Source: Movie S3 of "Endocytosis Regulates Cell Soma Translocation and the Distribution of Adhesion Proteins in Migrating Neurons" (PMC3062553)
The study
The authors culture explants of the anterior subventricular zone (SVZa) in a three-dimensional Matrigel/collagen gel, where young neurons migrate out of the explant. They interfere with clathrin or dynamin function and examine migration and the distribution of adhesion proteins.

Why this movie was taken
It is one of two example movies (cell in Figure 3C, right) of acute treatment with MiTMAB, a small-molecule dynamin inhibitor. Imaging is DIC (transmitted light), with no fluorescent marker; one image per minute. The protocol was normal imaging medium, then medium with MiTMAB for 30 min, then rinse and return to normal medium (washout). The frames at which medium was changed, the MiTMAB concentration for this cell and the scale are not given; no clock or scale bar is visible in the first and last frames. The image is a narrow strip at the left; the grey border and black area are empty. The paper's terms for such cells are leading process with growth cone at its tip, soma, rear, and dilation (a swelling of the leading process next to the soma).

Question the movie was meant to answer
How do the soma, rear and leading process of a migrating neuron behave before, during and after exposure to MiTMAB?

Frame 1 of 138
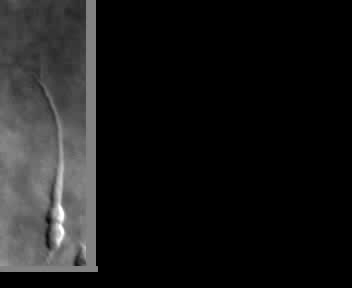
This is a young neuron migrating through gel from an anterior subventricular zone explant, polarised along one axis: a long, gently curved leading process ends in a fine tip, where the growth cone should be, and the cell body sits at the opposite end. Such neurons generally advance in steps. The leading process explores and grips the matrix, a dilation often forms ahead of the soma, and the nucleus and soma then move into it as actomyosin contracts and the rear lets go. Dynamin pinches endocytic vesicles off the plasma membrane, so it could help the rear release by internalising adhesion proteins and surplus membrane. MiTMAB tests that acutely, and washout asks whether the effect reverses.

The cell is probably still in normal medium and partway through a step. Two rounded swellings lie in tandem, separated by a sharp waist, and the front one tapers into the leading process. I read them as dilation and soma, but without a nuclear marker this could also be a single soma squeezed at its middle. A thin trailing strand at the rear suggests a remaining attachment or a retraction fibre. One frame cannot show whether the cell is advancing; the coming minutes must establish its baseline speed.

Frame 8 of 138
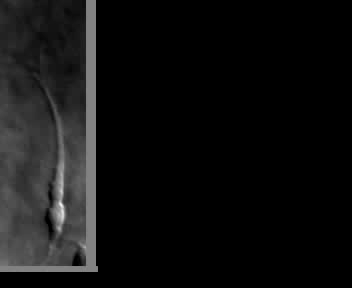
The neuron is completing a somal step: its rear compartment empties forward within about seven minutes. For the first few minutes the two swellings stay nearly equal. Then the front one enlarges while the rear one shrinks to a tapering tail. The waist between them holds its place in the gel as cell contents pass through it, which favours my alternative reading: one soma, probably with its nucleus, squeezing through a constriction. A tight spot in the matrix or a contractile cortical ring could produce this, and DIC cannot separate them. Actomyosin contraction at the rear is the likely driving force, as in other migrating neurons.

The leading process tip barely moves, so the soma is catching up with an anchored front. The rear edge advances but still trails a thin strand, so detachment is incomplete. By the end, the proximal leading process bulges slightly ahead of the soma, possibly a new dilation. If this is still normal medium, it shows that the soma and rear were moving before inhibition.

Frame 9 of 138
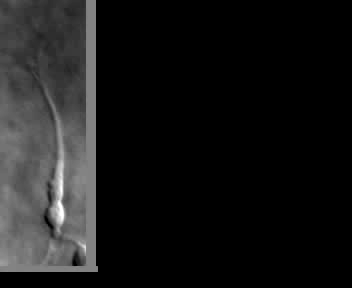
The neuron has nearly finished the rear phase of its step. In one minute the soma stays in place and looks rounder, while the tapering tail behind it draws up into a shorter, blunter stub. That fits residual cortical contraction pushing the last rear cytoplasm forward. Fine strands still run from the rear into the gel and toward the neighbouring object, so complete release is not shown.

Ahead of the soma, the proximal leading process stays swollen beyond a clear waist. This supports a dilation already in place for the next step, though without a nuclear or organelle marker its contents are unknown. The distal tip now appears as a small fork, probably a growth cone, but the whole field brightened in this frame, so better contrast may explain it. That shift could reflect a medium change or just illumination or focus, so I would not date MiTMAB from it.

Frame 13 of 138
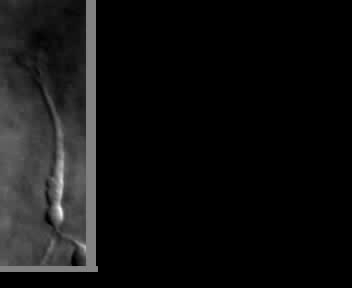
The soma is clearing its rear while the cell body behind the waist begins to shrink. The rear stub first broadens into a cone, then empties by the last minute, leaving a rounded back on a thin strand. The waist stays put in the gel as the soma behind it gets slightly smaller and the swelling ahead becomes broader and more sharply shouldered. That probably means cytoplasm is moving forward into the dilation, driven by rear contraction, though without a nuclear marker I cannot say where the nucleus is.

The rear is still tethered: strands run to the neighbour and into the gel, and they may be retraction fibres or processes of other cells. Release of these contacts is where dynamin-dependent endocytosis could matter.

At the front, the growth cone spreads, one branch reaching farther sideways from about the third minute, so the forked tip noted earlier looks real. The cell remains motile at both ends; the darkening field does not date the drug.

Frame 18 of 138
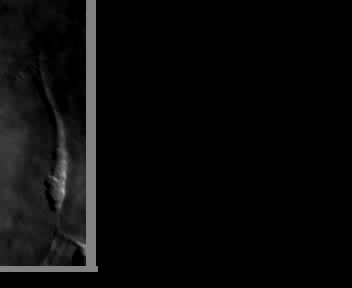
The neuron finishes this somal step: the rear compartment drains through the waist into the swelling ahead, and two bodies become one tapered soma. The rear compartment narrows within a minute, is a small stub by the second or third, and then merges into a cone as the waist disappears. The waist stays put in the gel until the rear has passed through it, again fitting a fixed constriction, with rear contraction probably supplying the push. The former dilation is therefore the new soma, although the nucleus remains unseen.

A longer, thinner strand now links the rear to the junction of fibres near the neighbour, so the body has pulled away while a tether persists. A sharp lip forms at the soma's front shoulder, perhaps a short side process or folded surplus membrane.

At the growth cone, the sideways branch is lost in the dimming for some minutes, but both branches can be made out again by the end, so the front keeps its fork while the soma catches up. Successful rear clearance shows no inhibition yet, but cannot date the drug.

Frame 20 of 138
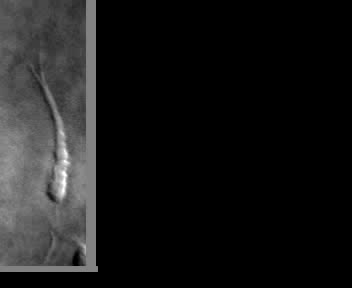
The neuron rounds up its rear but does not let go. In the first minute the tail thins into a drawn-out cone on a taut strand running to the fibre junction. In the next, that cone is gone and the soma ends in a blunt, rounded back slightly farther forward, while a faint strand still leaves the back toward the junction. Rear contraction probably drew the cone's cytoplasm into the soma and left only the thin tether outside it. Retracting the rear and detaching it are therefore separable for this cell, and the second is where endocytic removal of adhesions could matter, although DIC cannot show it. Contrast and focus jump between these minutes, so the strand's dimming does not show that tension was lost.

The side lip is no longer seen, and ridges and a small bulge mark the forward soma, perhaps cortical folds as the body shortens and rounds. Both growth cone branches are clear, so the front still holds its fork. The jump might accompany a medium change, but does not establish one.

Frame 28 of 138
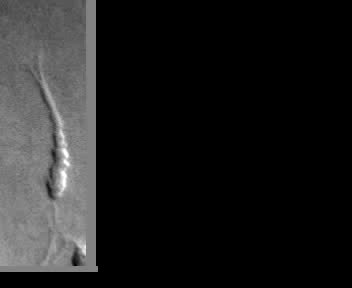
The neuron has largely paused: over eight minutes the soma creeps forward only slightly, at roughly a fifth of its stepping rate, with small back-and-forth shifts of its rear and no new translocation. After the previous steps this could be an ordinary rest between cycles, while the cell rebuilds traction and contractile tension. It could also be early dynamin inhibition, but a pause this short cannot separate them.

A strand runs from the rear to the fibre junction, in the line of the earlier tether and clear again by the second or third minute. The rear therefore stays attached through the pause.

The side knob persists at the front of the soma, and notches divide the body into uneven swellings, clearest at the end. Local cortical contraction or folded surplus membrane could produce these, but sharper contrast exaggerates them. Both growth cone branches remain, without clear net advance, so the front is holding too.

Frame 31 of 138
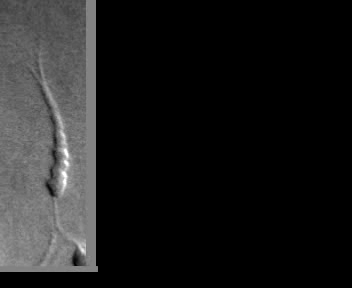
The neuron is still paused and still tethered. Over three minutes its soma gains no clear ground, and the notches and knobs along its front hold their positions, so they are standing deformations of the cell body rather than blebs that come and go. Only the rear changes shape: one flank pushes out into an angular shoulder while the end narrows to a wedge. Local cortical contraction, or pull from the strand, could cause this without moving the cell.

The rear strand now runs in one smooth curve into the neighbour's process, while the other fibre seems to end just short of it, though focus may exaggerate that gap. The rear is thus held while the soma rests. The strand may be this neuron's trailing process or the neighbour's extension.

Both growth cone branches persist without convincing advance. Blocked rear release under MiTMAB would fit, but so would an ordinary rest.

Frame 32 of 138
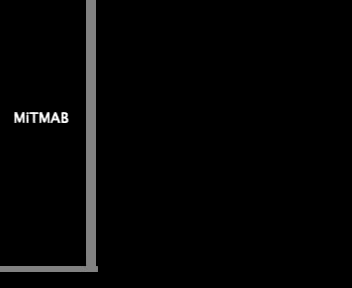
The neuron is hidden by a title card announcing MiTMAB, so no cell behaviour can be read here. The card most simply marks the switch to drug, making the preceding 31 frames the baseline. The pause and incomplete rear release I tentatively linked to early dynamin inhibition therefore probably belong to normal migration: this cell cleared its rear through the waist, then rested for about eleven minutes while still tethered.

That raises the bar for a drug effect, because a short stall or a persistent tether will not be enough. In other work, MiTMAB blocks dynamin from binding membrane lipids through its pleckstrin homology domain, so vesicle scission should fail within minutes. If rear release depends on this, the soma should stay stalled through the exposure and move again after washout, perhaps while the growth cone remains active. MiTMAB is also surfactant-like, so general membrane effects remain an alternative.

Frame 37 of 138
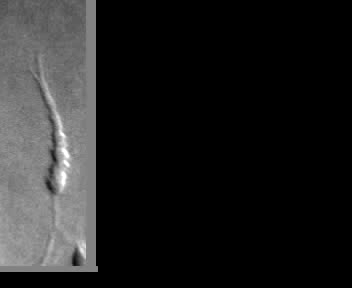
The neuron reappears after the drug card still polarised and tethered, so the first few minutes of MiTMAB, five at most by frame count, have not collapsed it. The soma keeps nearly the outline it had before the card: the shoulder on one flank of the rear persists, and only the very end is blunter than the earlier wedge. The soma has not moved forward. The thin strand still runs from that back to the fibre junction, so there is no visible release.

Ahead of the soma, the swollen proximal leading process carries a row of knobs and notches. They resemble the pre-drug folds, so I would not assign them to blocked endocytosis, although surplus membrane that cannot be internalised could add to them. Both growth cone branches persist, arguing against rapid general toxicity. The soma was already resting, so stalled rear release cannot yet be told from the baseline pause; the test is whether a new step begins during exposure.

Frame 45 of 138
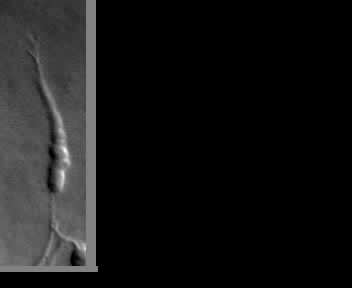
Under MiTMAB the neuron is uncoupling its two ends: the leading process grows while the soma stays put. The growth cone pushes clearly farther into the gel, by about a soma width, apparently losing its old side branch and forming a fork nearer the new tip. Exploration and traction at the front therefore seem to continue for now.

The soma stretches instead of stepping. Its broad flank flattens and the rear is drawn into a point over several minutes, then becomes blunt in the last minute at about its starting position, still tethered. Pull from the advancing front against an attached rear would explain this, as would contraction without release. That fits impaired adhesion removal, but the soma was already resting, so the evidence is suggestive only.

The knobs ahead seem to run together, with a side spur, from about the fifth minute, but contrast softens too, so this may not be a lasting fusion. A loop appears briefly along the rear strand and then shrinks to a knot at the fibre junction; it could be slack membrane or the neighbour's process.

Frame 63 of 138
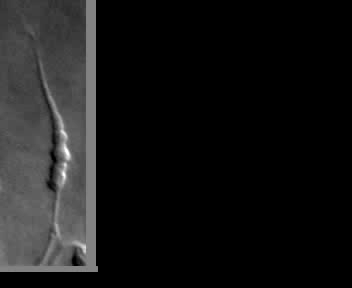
Under MiTMAB the neuron still extends at its front, but its soma has not taken a step for another 18 minutes. The growth cone advances modestly, loses its lower side branch and spreads again at the tip, while the leading process behind it thins. Outgrowth therefore continues without somal translocation.

The cell body is not inert. Two knobs stand out ahead of the soma for about seven minutes; the lower one is then absorbed, and a sharp waist forms between the forward swelling and the rear compartment. From about the ninth minute that compartment tapers into a cone, and it ends knobbly, with a small bulge on one flank. Before the drug, a similar rear compartment emptied through its waist within minutes; this one keeps much of its bulk and gains almost no ground. Contraction against an unreleased rear would explain this, and the stall now far exceeds the baseline rest, strengthening the case for a drug effect. Failed adhesion internalisation is plausible, but neither endocytosis nor force is visible, and surfactant-like effects remain possible.

The rear strand persists and looks thicker, perhaps from cytoplasm drawn into it or from focus, and briefly bears a short side twig near the soma. Its link toward the neighbour becomes indistinct, yet the soma does not spring forward.

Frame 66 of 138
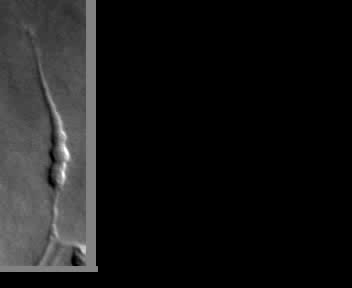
The neuron's rear compartment rounds up without advancing, so the soma is still stalled while its cortex remains active. Over three minutes the small flank bulge is absorbed and the knobbly cone becomes a smoother, fuller swelling behind a waist that holds its place. Cortical contraction that redistributes cytoplasm within the compartment would explain this; nothing clearly drains through the waist, unlike the pre-drug steps.

The tether changes with it. From about the second minute the strand thins where it leaves the soma, bends slightly and carries a small bead partway along. Its thickening was therefore not lasting, and it may now be under less tension, with a packet of cytoplasm or membrane left in it. It is not seen to break. The link toward the neighbour is distinct again, so its earlier fading was probably focus.

The growth cone reshapes at its tip without clear advance. By frame count, 30 minutes of MiTMAB should be ending about now, but nothing here marks the washout, so I would not call the rounding recovery.

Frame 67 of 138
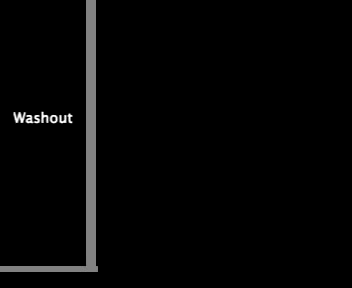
The neuron is hidden by a card announcing washout, so this frame shows no cell behaviour. If the card marks the medium change, the rounding of the rear compartment and the thinning, beaded tether just before it happened under MiTMAB and were not recovery. Over the whole exposure, the growth cone advanced and remodelled while the soma changed shape without stepping and the rear stayed tethered. The rear crept at about a tenth of its stepping rate and half its resting rate. Translocation was therefore arrested while outgrowth and cortical activity continued, but because the soma was already resting when the drug arrived, the drug can be credited with prolonging the stall, not with starting it.

In other work, MiTMAB's block of endocytosis is reversible [PMC4138991], so dynamin should regain membrane binding as the drug leaves, perhaps slowed by diffusion out of the gel. If failed endocytosis held the rear, that compartment should now drain forward through the waist and its tether should give way. Lasting arrest would suggest membrane damage or incomplete washout. A prompt step would support reversibility, although one cell could also simply be ending a long rest.

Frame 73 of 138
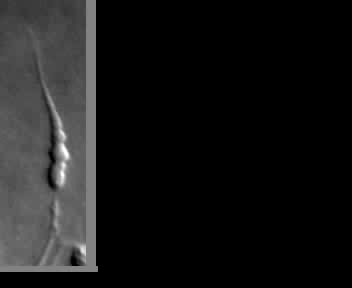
The neuron reappears in washout still compartmented, so a few minutes without MiTMAB, six at most by frame count, have not emptied its rear. A rounded rear compartment still sits behind a waist, with a larger angular swelling and a smaller knob ahead of it. The prompt draining I proposed as a sign of recovery has therefore not been completed. Slow drug loss from the gel, or time needed to clear accumulated surface adhesions, could explain the lag.

The rear attachment may be changing first. The strand from the fibre junction is thick and beaded, but fades just behind the blunt soma, leaving an apparent gap. Beading fits lost tension with membrane or cytoplasm left behind, so the tether may be thinning or parting. An earlier apparent release proved wrong, however, and a very fine link could be invisible here.

The leading process remains long and tapered, so polarity has survived the drug. Its growth cone is too faint to judge for branching or advance.

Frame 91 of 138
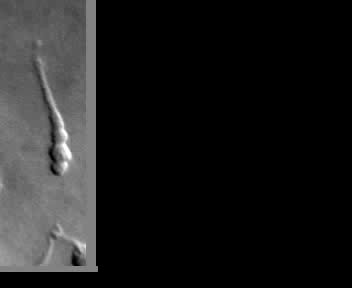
In washout the neuron loses its tether and draws its rear forward, while its front briefly pulls back, so this is not yet a clean step. The strand is still joined to the soma about three minutes in, so the gap I noted before was not yet a break. It parts by about the fifth minute, and its stump shortens to the fibre junction by the tenth, as a slackened tether would. A thin process then reaches out again from the junction toward the soma for a few minutes and shrinks away, perhaps the neighbour's own protrusion; no lasting link reforms.

The rear compartment shrinks behind its waist over about 15 minutes, at roughly a third of the pre-drug pace, while the swelling ahead holds its place. Restored dynamin activity could have allowed adhesion removal and release, but delayed breakage under sustained contraction would look similar.

Within about four minutes of the tether parting, the growth cone draws back by more than half a soma width and rounds into a bead on a thin neck. It then holds, and the thick shaft refills outward toward it. That order, rear first and front second, suggests that front grip slipped when rear tension was lost, though resumed endocytosis or lingering drug stress could also weaken it. Net forward migration of the front has not recovered.

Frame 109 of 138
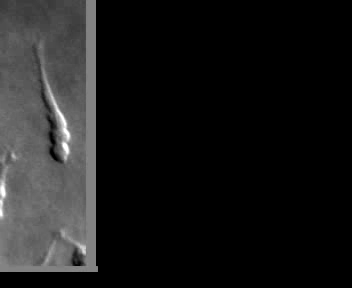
In washout the neuron completes a rear-clearing step, so somal translocation is recovering, though slowly, at under a third of its pre-drug pace. The rear compartment narrows to a cone within three minutes, then merges gradually into the swelling ahead, leaving a rounded back with a small nub by the end. The next waist holds its place while the proximal leading process thickens ahead of it, as expected if contraction pushes cytoplasm forward; the nucleus remains unseen. No tether is visible behind the cell, so release now looks lasting.

The front has not collapsed. Cytoplasm refills the thin neck until the shaft is continuous with the bead at its tip, by about the ninth minute, so the bead was the growth cone waiting in place. The tip then slips back a little and ends in a faint fork.

A neighbouring process, probably another neuron's, also enters and thickens, showing that motility is not confined to this cell. Release followed by translocation fits restored dynamin function, but delayed tether breakage could also have permitted it.

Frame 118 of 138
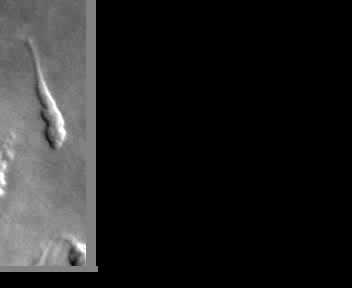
The neuron clears its rear a second time in washout, now faster, at about two-thirds of its pre-drug pace. For about four minutes the rear compartment shrinks only slightly behind a sharp waist. It then narrows abruptly, and within another four minutes it merges into the swelling ahead, leaving one tapered soma with a blunt back. The waist again holds its place while the rear passes through it and the proximal leading process fills out, so rear contraction is probably driving cytoplasm past a fixed constriction. No tether reappears, so there is no visible rear anchor left to resist.

The front advances a little too: the tip regains a few minutes' earlier loss and bears a faint, splayed growth cone, so the two ends are coordinated again rather than both being drawn in. Repeated, faster steps favour restored dynamin function over a single delayed tether break, though once free, the cell might step without it. The neighbouring process also advances and thickens, so a general recovery of motility in the gel remains possible.

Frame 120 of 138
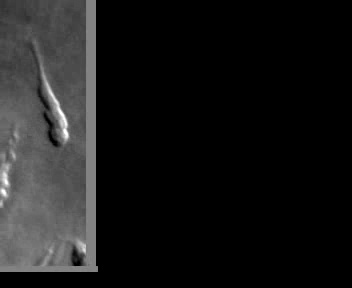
The neuron finishes drawing up its rear and appears to be setting up another clearing step. In the first minute the wedge-shaped back shortens into a smooth, rounded end, and in the second it gains little more. Residual cortical contraction probably moved the last rear cytoplasm forward, and with no tether visible behind it nothing pulls the back out into a point again.

A shallow notch already present on the soma deepens on both flanks by the end, marking off a rounded rear compartment. The earlier steps began from this two-part form, so the cell may be meeting its next constriction or tightening a cortical ring there, although higher contrast sharpens the notch too.

The leading process holds its length, and a faint wisp beyond its tip is probably the growth cone, without clear net advance. The neighbouring process extends meanwhile. Two minutes add continued rear motility in washout, but no new test of dynamin's role.

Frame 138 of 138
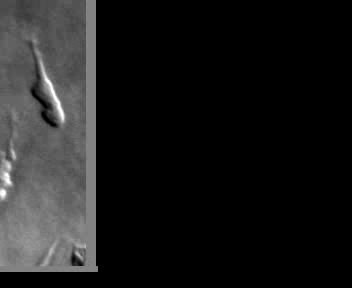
The neuron is partway through another clearing step in washout as the movie ends. The rear advances most abruptly between about the third and sixth minutes, when the small rounded rear compartment is absorbed, then keeps gaining ground slowly. The notch I expected to become the next constriction was therefore transient; the lasting waist lies farther forward. It holds its place while the body behind it shrinks and the swelling ahead broadens, probably as contraction moves cytoplasm forward, with the nucleus still unseen. No tether reappears.

The leading process tip stays nearly fixed, with a faint splayed growth cone by the end, so the process shortens because the soma is catching up with an anchored front.

Across the movie, the soma stepped and then rested before MiTMAB, stayed stalled during exposure while the front grew, and stepped repeatedly after washout. This fits a reversible need for dynamin in somal advance and rear release. One cell, already resting when the drug came, cannot exclude a long rest, chance tether breakage or surfactant-like effects, and endocytosis itself was never visible.

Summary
A migrating SVZa neuron explores with a growth cone, while its soma follows in steps, emptying a rear compartment forward through a narrow waist. Contractile force at the rear probably drives this, and the rear must also let go. By frame count (one per minute; cards make times approximate), the neuron cleared its rear twice in the first 20 minutes, then crept at about a fifth of that rate, still tethered, until the MiTMAB card at frame 32. During exposure (frames 37–66), the growth cone advanced by more than a soma width and the leading process lengthened and thinned. The soma stretched, tapered and rounded but its rear crept at only about a tenth of the stepping rate, and its strand persisted. After the washout card (frame 67), the strand parted near frame 78, the growth cone drew back over the next four minutes, and the rear slowly drew in by frame 91. Rear-clearing steps followed by frames 109 and 118, the second at about two-thirds of the pre-drug pace, and another was under way at frame 138. The soma ended well ahead of its drug-phase position, with a shorter leading process whose tip lay slightly behind its early-washout position.

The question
This movie answers partly. Before MiTMAB, soma and rear advanced (frames 1–20), then nearly paused (20–31) with a forked growth cone holding the front. During exposure, the leading process extended (37–63), while the soma changed shape without stepping and the rear stayed tethered (37–66). After washout, the rear detached and retracted (73–91) and the soma stepped repeatedly (91–138), so translocation recovered; net front advance did not. This fits reversible inhibition of soma and rear movement with outgrowth spared. However, the soma stopped about eleven minutes before the drug card, exact medium changes are unknown, and this is one cell. The companion MiTMAB movie (Movie S2) helps: that soma finished drawing in its rear within about 12 minutes of drug, stayed rounded and still, and moved again only about 30 minutes after washout. Its leading process persisted but did not clearly extend during exposure, so arrest and recovery of the soma recur, whereas front growth may be particular to this cell. Dynamin activity, endocytosis and adhesions were not visible.

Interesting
1. The waists held their places in the gel while the body passed through them (frames 1–15 and 91–118). Two that lay ahead of the stalled soma late in MiTMAB stayed at the same sites for about an hour, until the soma passed in washout. They could be tight matrix gaps or contractile cortical rings anchored to the gel; such persistence slightly favours the gel. I am sure of the behaviour, not the cause. Image labelled nucleus, myosin II and matrix fibres together, or vary gel pore size.

2. The rear tether ran to a junction with fibres near another cell, and became beaded before parting (frames 66–78). Late drug and early washout may have lowered its tension, or it may have been failing mechanically. Confidence is moderate for beading, low for cause. Label membrane and adhesion proteins, then cut tethers by laser during MiTMAB: a prompt step would implicate rear release.

3. The growth cone drew back and rounded into a bead just after the tether parted (frames 78–82), then the shaft refilled toward it (80–100). Loss of rear tension or resumed adhesion internalisation might weaken front grip. Confidence is good for the order, low for cause. Track growth cone membrane and matrix displacement through washout, with vehicle controls.

